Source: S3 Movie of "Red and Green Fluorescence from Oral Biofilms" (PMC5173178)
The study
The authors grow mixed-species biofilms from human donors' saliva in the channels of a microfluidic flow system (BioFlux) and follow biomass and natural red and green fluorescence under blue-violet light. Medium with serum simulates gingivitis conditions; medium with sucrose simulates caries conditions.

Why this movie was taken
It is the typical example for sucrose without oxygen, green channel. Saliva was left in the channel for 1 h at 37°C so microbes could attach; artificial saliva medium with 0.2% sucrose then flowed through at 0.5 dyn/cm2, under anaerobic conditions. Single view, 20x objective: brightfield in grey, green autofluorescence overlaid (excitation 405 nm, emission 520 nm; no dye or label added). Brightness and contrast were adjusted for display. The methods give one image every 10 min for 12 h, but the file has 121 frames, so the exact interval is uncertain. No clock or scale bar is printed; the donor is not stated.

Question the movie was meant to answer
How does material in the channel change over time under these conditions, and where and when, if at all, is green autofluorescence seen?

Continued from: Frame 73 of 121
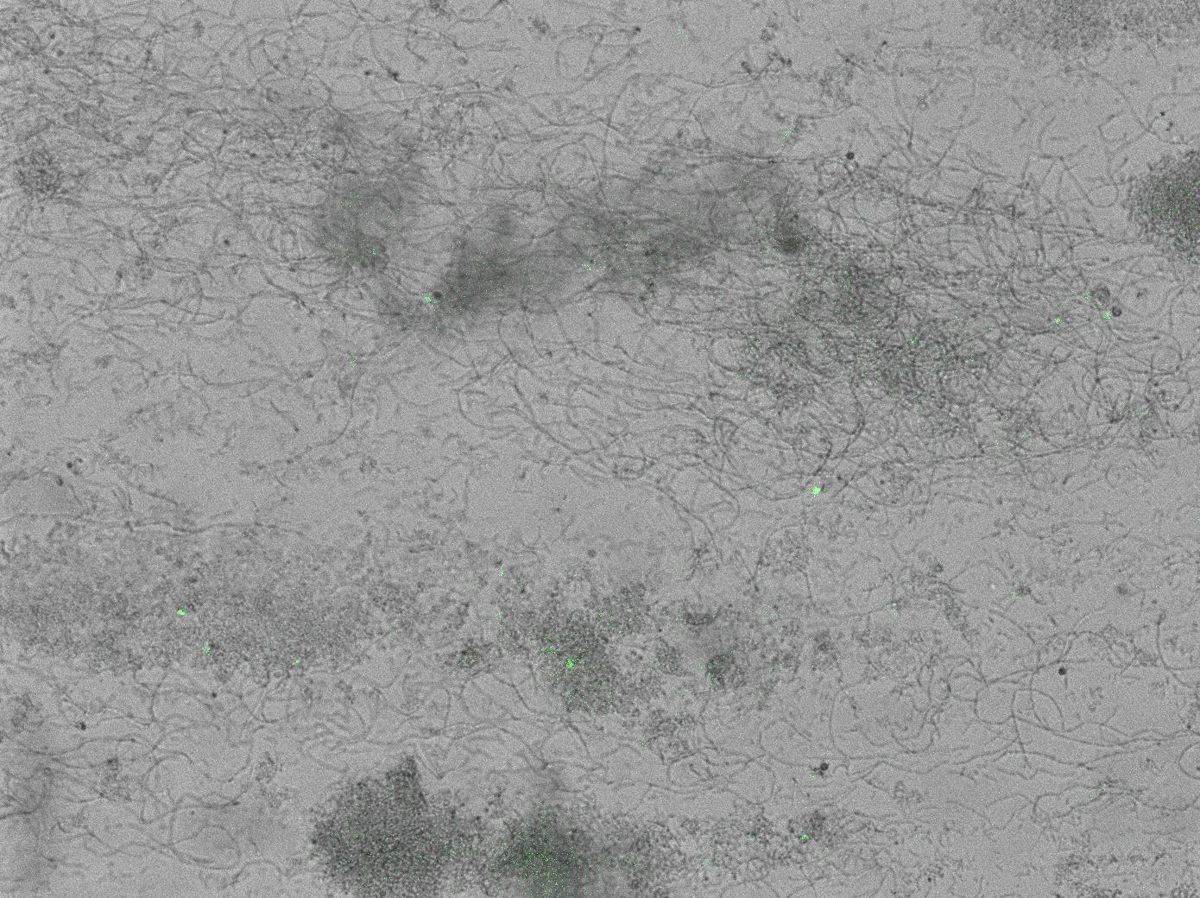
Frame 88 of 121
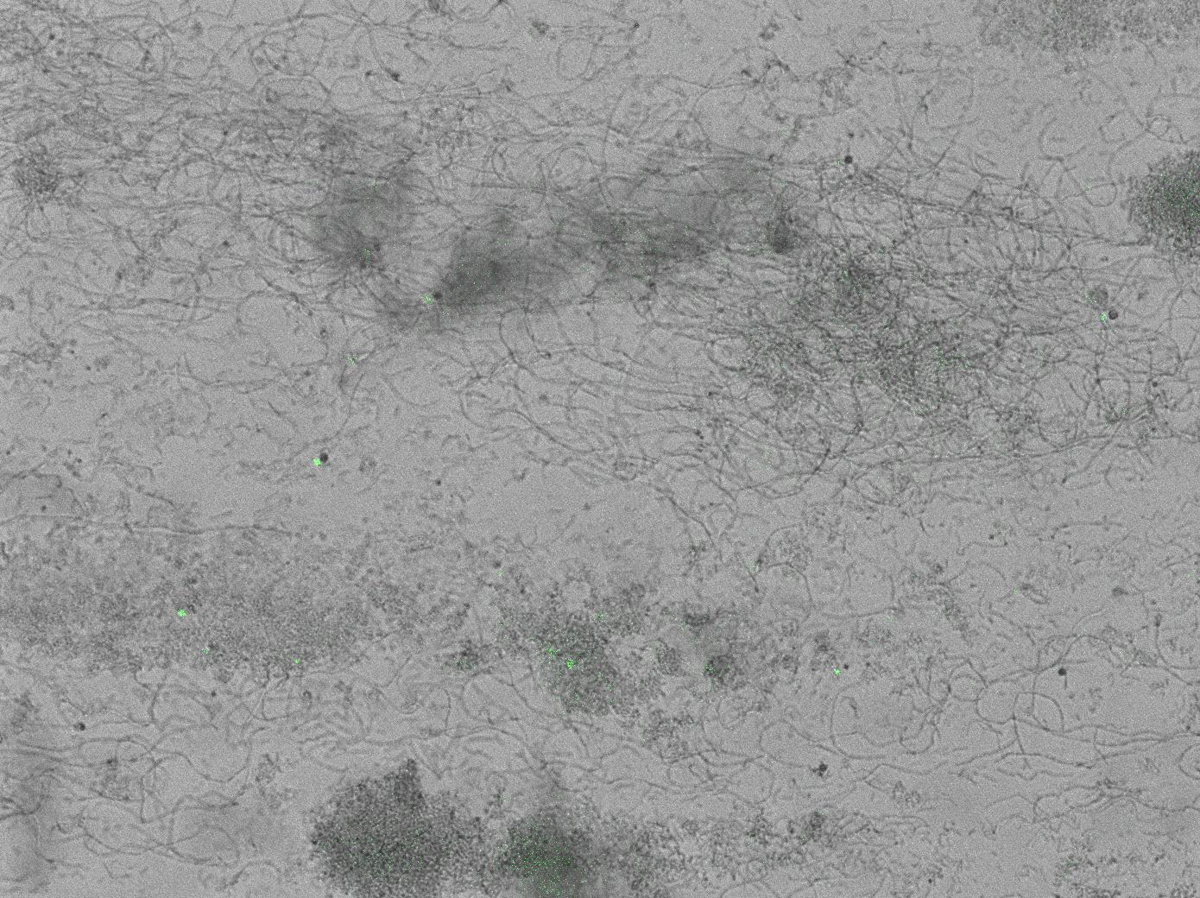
The biofilm remains at a standstill, while one loose body suggests that the flow has weakened. A dark round body with a green emitter leaves the lower edge of the filament net, hesitates, then moves along a smooth, curved path through open channel, gaining speed. It travels toward the side I inferred to be upstream, yet takes many frames to cross less than half the field. Free material in normal flow should pass much faster, and downstream. Slow backflow or eddying in a partly blocked channel is one explanation; crawling by a surviving host cell is another, though no cell features are resolved.

The green point keeps nearly the same offset from the body despite its changing course, which supports channel misalignment and makes the body itself the likely emitter.

Filament loops, the captured mass and the compact colony stay almost unchanged, so growth remains arrested, plausibly through acid or depleted nutrients. Resident green points persist in the granular cluster, without a lasting community-wide rise.

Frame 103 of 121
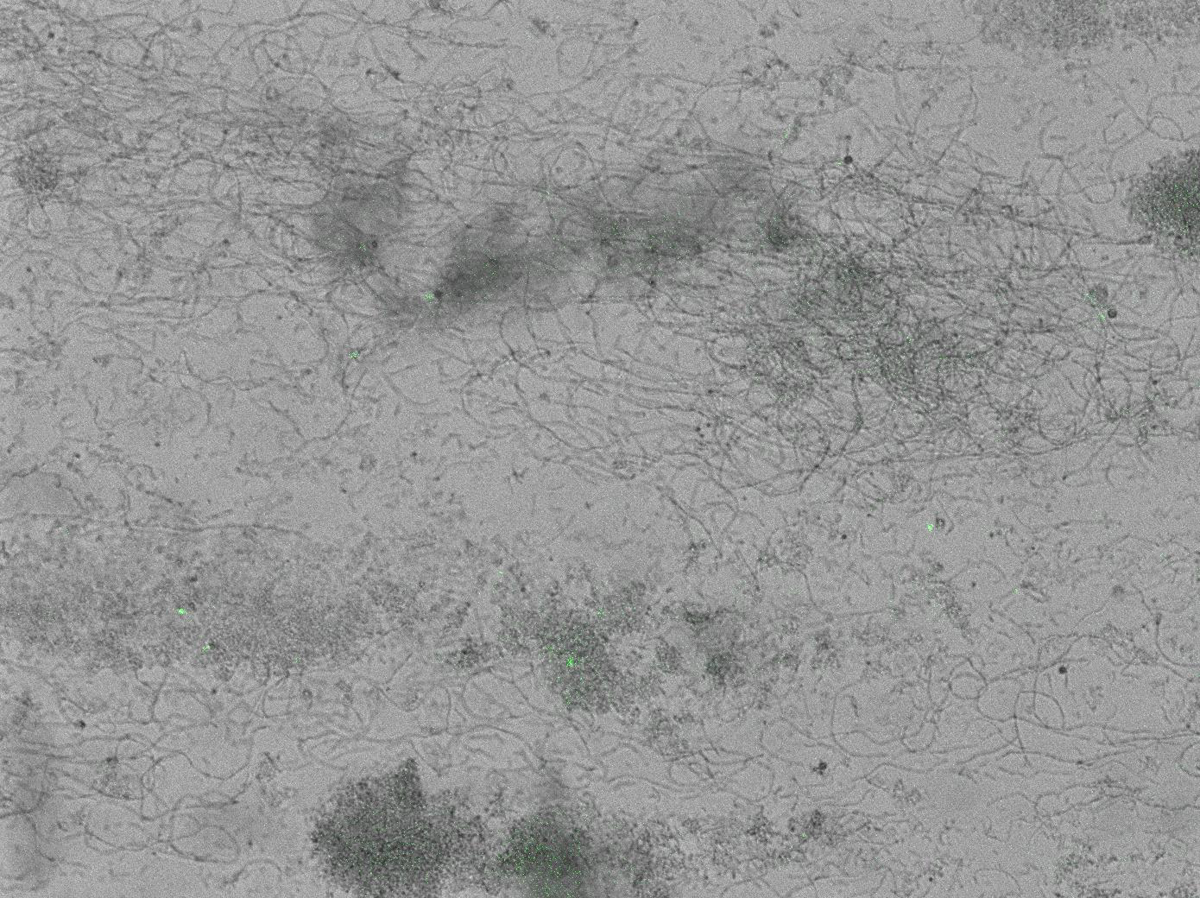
The biofilm is almost at a standstill, but its surviving colonies still thicken slowly. Individual filament loops, the captured mass and the granular cluster keep their places and opacity. The compact and right-edge colonies keep their outlines yet let slightly less light through, so cells probably still divide there, far more slowly than before. Sugar exhaustion, acid or poor supply could each hold division back, and these frames cannot separate them.

The loose emitting body first slows, hovers and even backs up a little, then moves on and reaches the view's edge on the presumed upstream side. Such an uneven course suits weak, shifting backflow with brief sticking to the surface, but a crawling host cell remains possible. Small specks in the open channel change position or vanish between frames, so loose material still moves.

Point emission remains local. One granular-cluster point persists while its neighbour fades, another emitter has just appeared beside a small body in the open channel, and haze in the captured mass only fluctuates. The two thickening colonies, however, gain a very faint green speckle, which could be biomass-linked emission just crossing the display threshold.

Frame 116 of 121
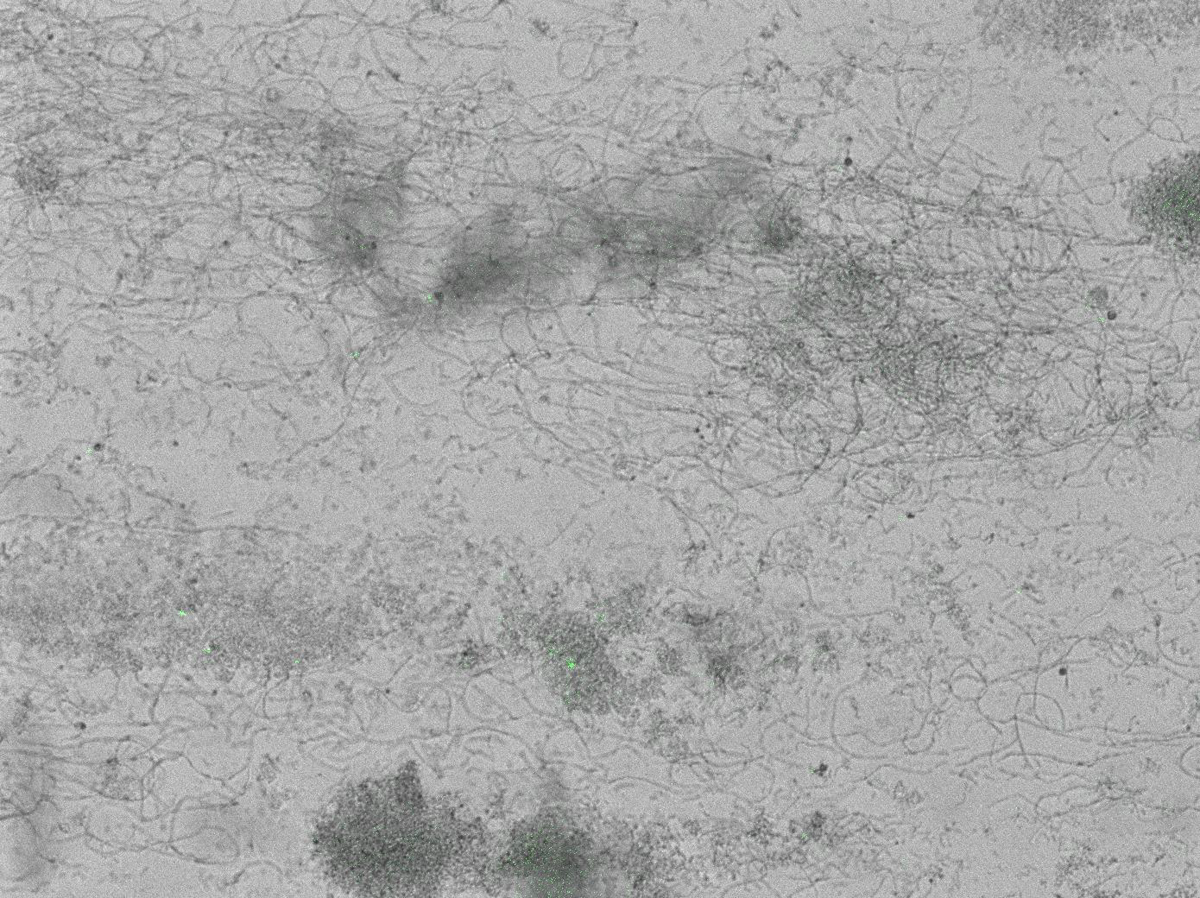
The attached biofilm stays nearly arrested, with filament loops, the captured mass and the colony outlines unchanged, while loose bodies still travel through the open channel. The emitter-bearing body I last saw newly arrived moves frame by frame toward the presumed upstream side, skirting the lower edge of the net, swinging briefly across to the granular band and back, and crossing about two-thirds of the field in eight frames. It then stops beside small clumps near that end and stays there, apparently captured.

A second body taking this direction, faster on average than the first, makes one crawling host cell a weaker explanation. Slow reversed or diverted flow is more likely, or my flow direction was wrong; movement this slow suggests the normal medium flow is not reaching here. Poor renewal of sucrose and retained acid could then explain why growth has almost stopped.

The granular cluster's "faded" neighbouring point is visible again, so that was fluctuation. Discrete points still dominate the emission, and there is no community-wide gain, but the compact and right-edge colonies keep the faint speckle they acquired as they slowly thickened.

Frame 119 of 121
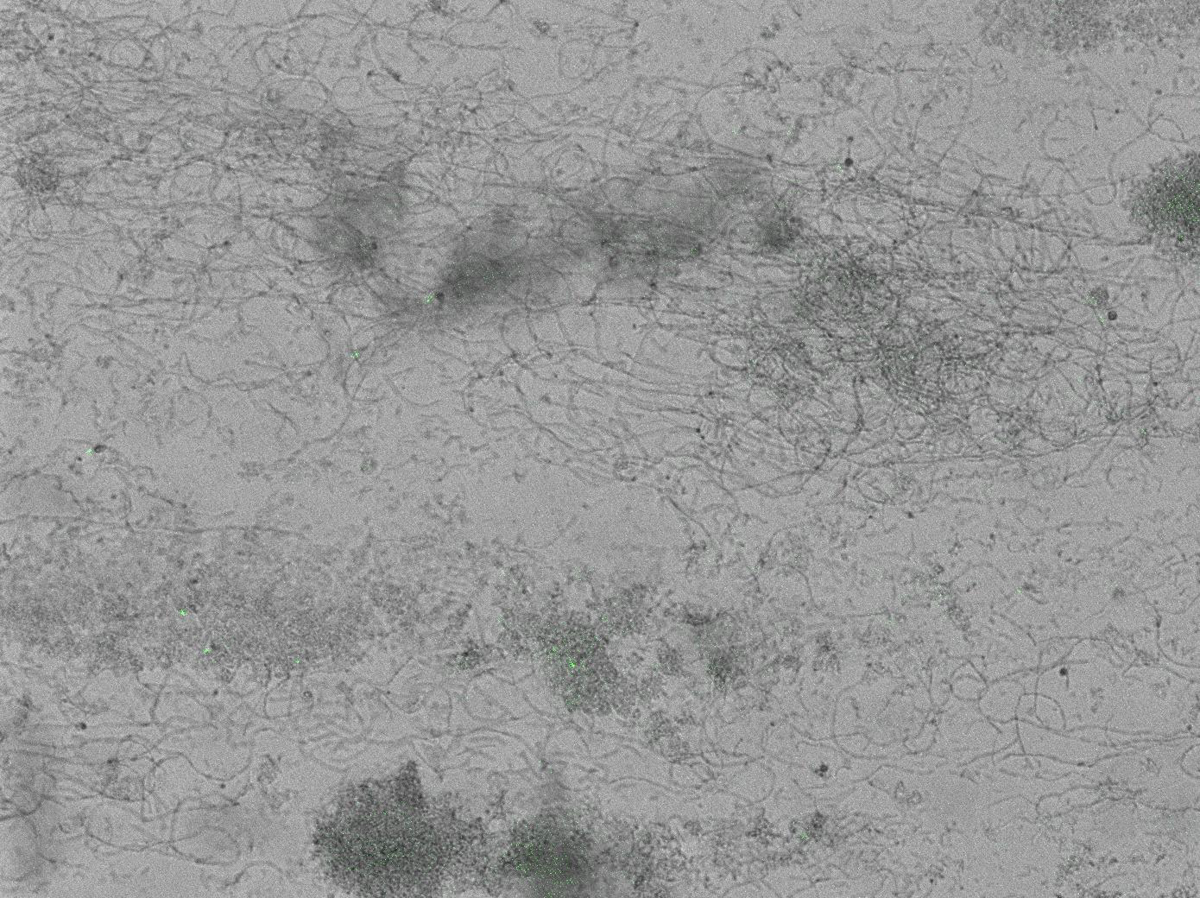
The biofilm remains arrested to the end of this short interval, with neither measurable growth nor detachment. Individual filament loops, the captured mass, the granular cluster and the compact colony keep their places and outlines, so their bonds still hold under whatever weak flow persists. Loose material has not stopped entirely: small specks among the filaments appear, move or vanish between frames. The emitter-bearing body near the presumed upstream end, however, stays beside its small clumps throughout, which supports capture there.

Green points persist in the granular cluster and beside the captured mass, while another appears within that mass only in the latest frame, too briefly to call lasting. The dense colonies, including the compact one, show faint green speckle. It is no stronger than a few frames ago and does not simply follow the small swings in brightfield brightness, so it is probably weak emission from these colonies rather than a brightness effect, but a short, steady stretch cannot show new fluorophore production.

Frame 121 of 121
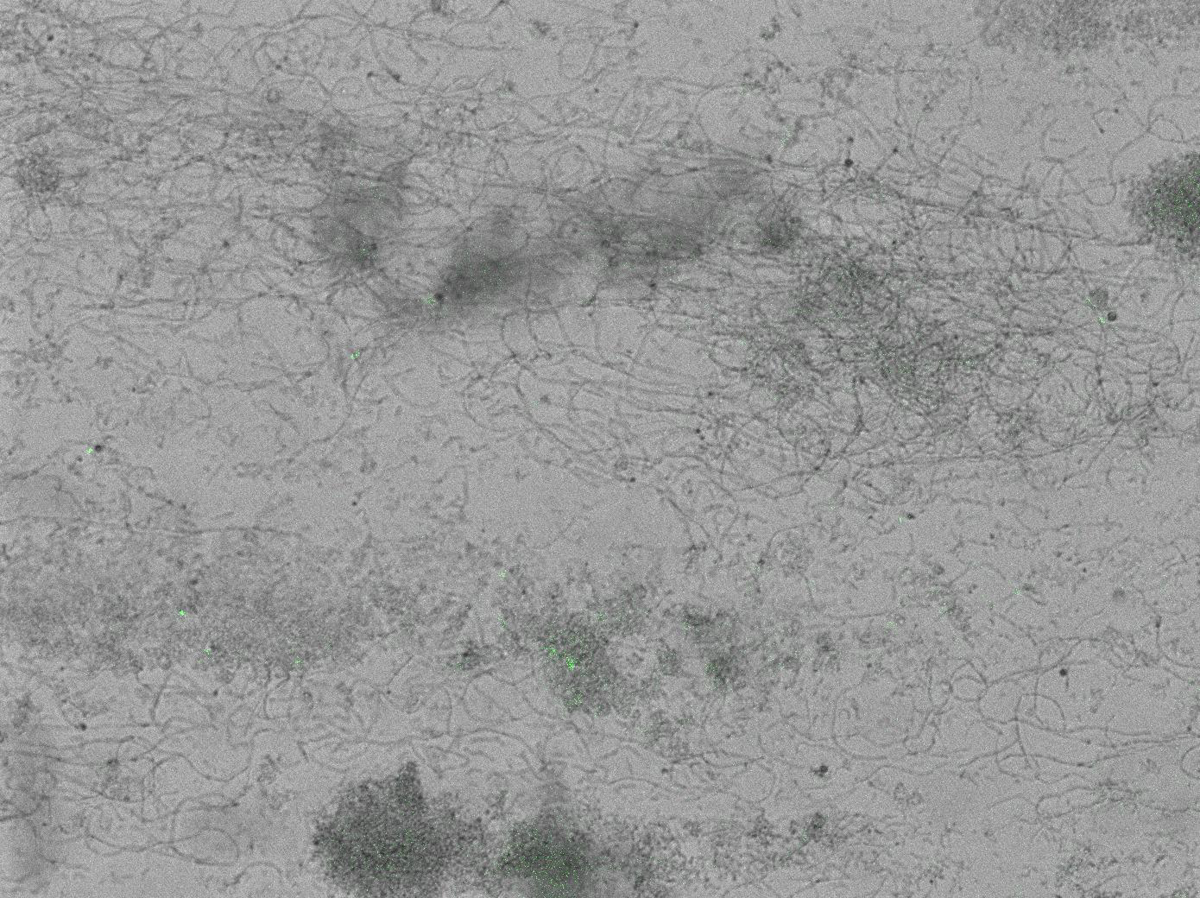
The community ends in near-arrest, still attached but neither visibly growing nor shedding in these last frames. Filament loops, the captured mass, the granular cluster and the compact colony keep their places. The net's central tangle looks softer only in the last frame, but so do the colonies and the captured mass, so a slight focus change explains this better than cell loss.

Emission still turns over locally. The new point in the captured mass has gone, while one beside a dark body at the net's downstream margin persists over the last two frames. Several points brighten in the granular cluster and faint green tints the tangle, but two frames cannot separate new fluorophore, perhaps oxidised flavin, from focus or display effects.

Overall, biomass changed through growth, capture and abrupt detachment, then held almost still while the compact and right-edge colonies thickened slightly. Green was strongest in the thick imported biofilm and left with it; resident emission stayed mostly in points, with a faint speckle gained by those two colonies. Scarce nutrients, acid and weak flow remain plausible, untested causes of the near-arrest.

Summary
Salivary microbes attached, grew and were repeatedly stripped away before the remaining community almost stopped changing. Times are frame numbers, because the interval is uncertain (10 min per frame would give 20 h; a 12 h run, about 6 min). In frames 1–5, adhesion sorted the founders: loose cells left while small clusters held. By frame 20, growth dominated. Compact colonies thickened and filaments lengthened, probably by division fed by sucrose fermentation, and by frame 42 a looping net had formed despite two detachments (28 and 42). Thick biofilm entered at frame 43, far faster than division allows. It crept, deformed and surged until frame 46, spread more and more slowly until frame 50, then was gone by frame 51, probably because drag exceeded its adhesion. The low net and compact colonies largely survived, and the net caught another mass at frame 52 that locked in place by frame 54. From then to frame 121 the layer was almost frozen: the compact and right-edge colonies darkened only slightly, suggesting very slow growth, while loose bodies drifted. Weak or stopped flow, exhausted sugar or acid may have slowed growth; the movie cannot separate them.

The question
The movie answers partly. Biomass in view rose through attachment and growth with setbacks (frames 1–41), fell at 42, jumped with imported biofilm (43–50), fell abruptly (51), and then stayed almost constant (54–121). Green autofluorescence was seen from frame 1, mostly as isolated, often transient points or passing material, such as a bright flake at frame 12. It became broad and intense only in the thick biofilm, clearly by frames 46–50, and left with it. Resident biomass emitted weakly: the right-edge colony's green rose as it grew (34–41) and fell when it thinned (42). Afterwards, points persisted in the granular cluster, and the compact and right-edge colonies slowly gained faint speckle (about 75–121). At equal opacity these colonies differed from each other and from the imported biofilm, so density alone does not predict emission. The movie does not identify the fluorophore, adjusted display prevents reliable intensity comparison, and one field cannot represent the whole channel.

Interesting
1. Thick imported biofilm glowed (46–50) while the compact colony stayed almost dark. Even where both let through the same light, the imported material at frames 44–46 showed roughly ten- to twentyfold more displayed green than the compact colony at its densest (38–41). Stacked weak emitters explain the bright core; different species or more oxidised flavin could explain the rest. I am confident of the contrast, unsure of its cause. Emission spectra and confocal depth scans, followed by species-specific FISH and brief oxygen exposure, could test these.

2. The filament net outlasted the thick biofilm (51) and then held a new mass (52–121), so it may act as a scaffold that reseeds biomass. Retention is clear; a causal role is only moderately likely. FISH could identify the filaments, and glucan-degrading enzymes or tracer clumps could test what binds the mass.

3. Near-arrest coincided with slow drift of two loose bodies toward the presumed upstream side (about 73–97 and 103–111). The study's serum-fed and aerobic sucrose films also freeze partway, at about frames 40 and 66, so clogging or a halt in flow, limiting nutrient renewal, fits better than a cause specific to anaerobic sucrose. The near-arrest is clear; the link to flow is likely but unproven, and my flow direction could be wrong. Tracer beads, pH and sucrose measurements, then restored flow or buffered fresh medium, would separate the causes.

